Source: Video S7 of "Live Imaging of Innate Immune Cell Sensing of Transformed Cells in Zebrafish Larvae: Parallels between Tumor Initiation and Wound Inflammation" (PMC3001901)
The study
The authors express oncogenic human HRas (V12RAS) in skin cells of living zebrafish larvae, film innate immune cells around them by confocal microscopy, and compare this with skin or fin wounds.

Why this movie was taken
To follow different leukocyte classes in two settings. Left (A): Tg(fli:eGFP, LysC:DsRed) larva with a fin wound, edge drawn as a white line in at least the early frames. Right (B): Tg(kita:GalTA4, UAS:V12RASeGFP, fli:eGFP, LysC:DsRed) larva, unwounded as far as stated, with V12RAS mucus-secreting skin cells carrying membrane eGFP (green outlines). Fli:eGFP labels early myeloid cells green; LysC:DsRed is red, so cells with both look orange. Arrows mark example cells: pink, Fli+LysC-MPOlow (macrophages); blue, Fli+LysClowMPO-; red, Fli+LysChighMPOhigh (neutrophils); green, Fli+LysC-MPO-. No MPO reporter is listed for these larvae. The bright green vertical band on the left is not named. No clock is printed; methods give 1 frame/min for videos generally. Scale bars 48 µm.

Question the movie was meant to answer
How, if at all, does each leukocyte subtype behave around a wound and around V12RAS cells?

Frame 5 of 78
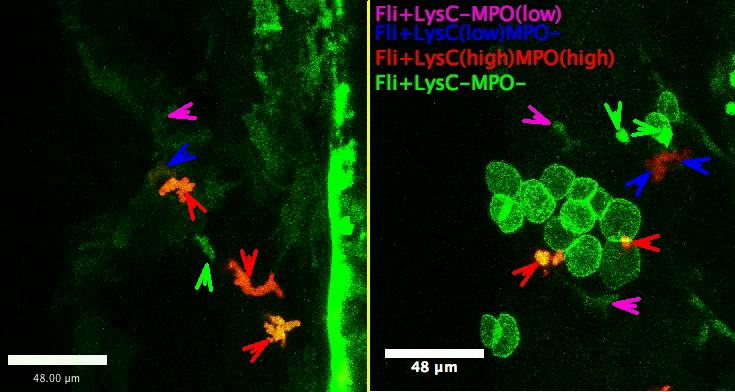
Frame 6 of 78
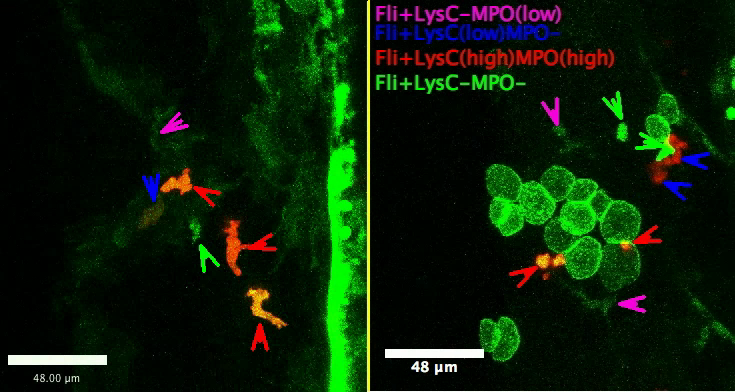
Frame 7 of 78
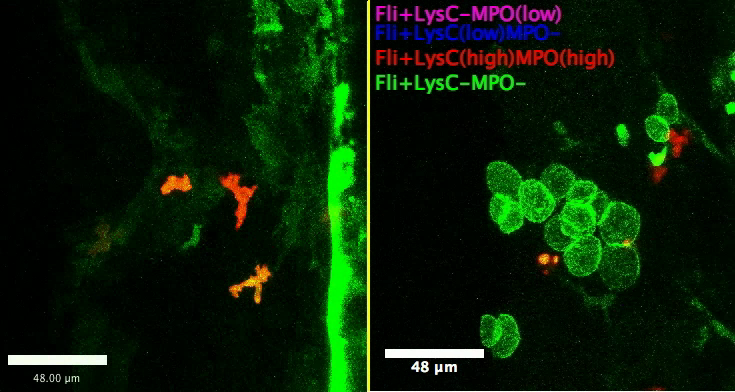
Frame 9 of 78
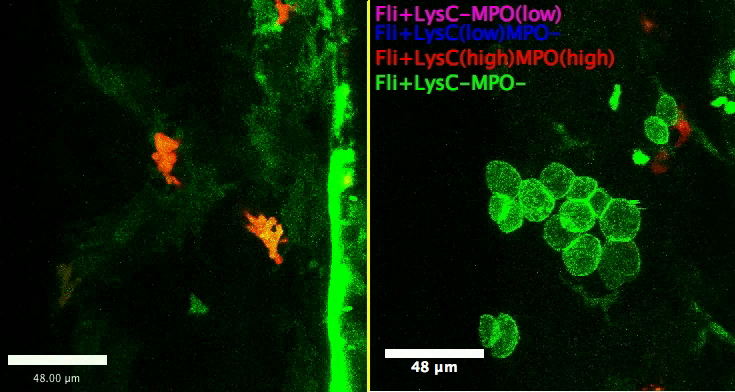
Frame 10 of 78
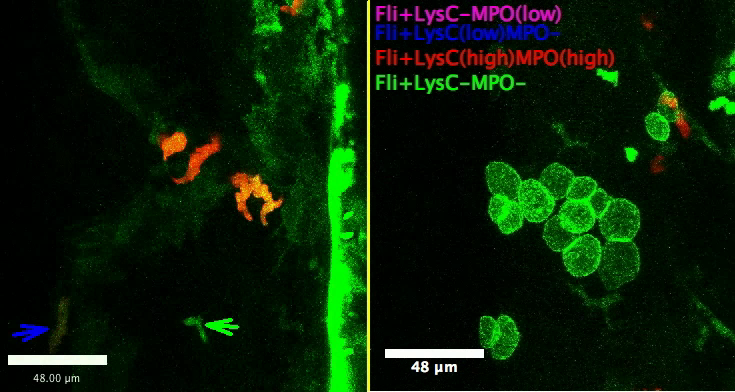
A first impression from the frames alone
Two neutrophil visits about an hour apart use the same RAS-RAS junction. In frames 5-7 the early neutrophil shrinks to a small LysC spot at the border between two corner RAS cells. In about frames 69-75 a Fli-rich neutrophil, entering from elsewhere, bunches and extends lobes at what appears to be the same border. Most of the other cluster borders receive no clear LysC contact. Inference: this junction may be locally distinctive, for example leaky, stressed, a source of attractant, or simply a physical opening. Two visits are few, and the corner may just be the easiest to reach. The earlier notes treated these visits as separate events.

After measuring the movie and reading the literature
Neutrophils keep reappearing at one pre-cancer cell border
In one zebrafish larva, three of the four times neutrophil signal came up against a cluster of skin cells carrying a cancer gene it was at the same one of 19 cell-to-cell borders, once as a faint patch with no visible path in, but how and why is untested and the repeats may be one cell, chance or easy access.

Passage of neutrophils through this border cannot be tested here: it needs the z-stacks, and a cause needs reporters and a matched control cluster. What can be counted is position, in one cluster of one larva.

Do neutrophils treat all parts of a RAS clone alike? The first reader saw two visits about an hour apart. After alignment to the RAS outlines both lie on the border between the two corner cells, in frames 2-8 and from frame 69 to the end. Looking below the usual threshold adds a third: a faint LysC patch in frames 35-39 that slides about 5 um along the same border. In that low-level scan none of the other 18 borders shows any signal. In all, 3 of 4 LysC episodes at the cluster fall on this border; the fourth, the left-hand early cell, does not.

The first neutrophil left by shrinking to a point on the border, and the patch came and went with no lateral path. I infer a cell at another depth. Two facts weaken the idea of active passage. Other LysC cells dim in frames 6-10, and dim LysC signal elsewhere rises in frames 34-37. A small change in imaged depth could therefore produce part of this, although RAS cells show no large shift. It would still place a LysC cell at the border, perhaps the same one both times.

Chance is not excluded. The border is not unusually exposed: 9% of random footprints touch it, within the 6-14% range. Long dwell was rare in simulations, 1-6%, but a mere touch ranged from 4% to 51%. A faint macrophage-like process reached the nearby outer edge before the last visit and may matter for that visit only.

One of five other movies gives a parallel. In S11 the doublet beside the H2O2 pulse has LysC on its border in 25 frames, but a doublet with no reported pulse has 21, and two others 2 and 5.

The paper draws the two visits as separate tracks in Figure 4B(ii) and reports neutrophils focusing on an H2O2 zone. I found no border-level comparison there and no mention of the middle patch. Endothelial crossing hotspots, with second-wave reuse, are known. What is left as new is a candidate for such reuse at a RAS-RAS border. The decisive test is whether LysC signal in frames 5-8 and 35-39 continues below the border in the original stacks.

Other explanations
(1) Corner geometry or chance, about 25%. For: touch rate up to 51% for the late cell's entry in the fast walker model. Against: 4% in the slow model, long dwell at most 6%; the middle patch used no visible side route.
(2) Same neutrophil staying out of range at the border and showing again in frames 35-39, about 15% as the whole story for the first two episodes. For: same position, depth-like fading. Identity is untraceable. The late cell enters at the lower edge at about frame 47, so it could even be the same cell returning; green/red means are alike (81/191, 85/187).
(3) Local attractant such as H2O2 or debris, about 15%. For: S11 and H2O2 dependence in the paper. Against: no reporter here, border GFP shows no clear trend after frame 25, and a no-pulse S11 doublet is also busy.
(4) Macrophage guiding the late neutrophil only, about 5%. A faint Fli+ process appears outside cell 12 near the border: green 12-15 in frames 8-48, 20-21 in frames 64-66, controls about 11-12 then. It cannot explain the earlier episodes.
(5) Drift, arrows or bleed-through: rejected by registration, masking and 0 of 18 other borders.

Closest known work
Nearest: PMC3001901 (source, opened). Same larva; visits drawn separately, and local reuse of an H2O2 zone and a two-visit neutrophil reported. Left as new: reuse of one named border, and the frames 35-39 patch.
PMC10407253 (opened, passages): second-wave neutrophils cross near first-wave sites; endothelium in vitro, waves 5 min apart.
PMC8437435 (opened, passages): particular endothelial junctions are neutrophil crossing hotspots; no oncogene.
PMC4585460 (opened, passages): neutrophil contacts with RasG12V skin cells last under 1 to over 90 min, 26% of cells contacted unwounded; counted per cell, no border reuse in passages read.
PMC3398414 (opened, passages): leukocyte PGE2 in the same model; nothing on contact sites found.
PMC4221567, PMC7226149: seen only as search openings.

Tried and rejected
Drift as cause of the match: rejected. The frames 35-39 patch as noise: rejected, 0 of 18 other borders. Shared depth shift: not rejected, since other LysC signal changes in the same frames. Watershed split was poor, so hand-fitted ellipses were used. A joint two-visit probability of 0.00075 was discarded as model-dependent; the same run gave 0.0135 for any shared border, and the faster model 0.41 for merely sharing any border. Unusual exposure of the border: not seen. Border brightening as damage: no clear trend after frame 25. eGFP-only control: uninformative.

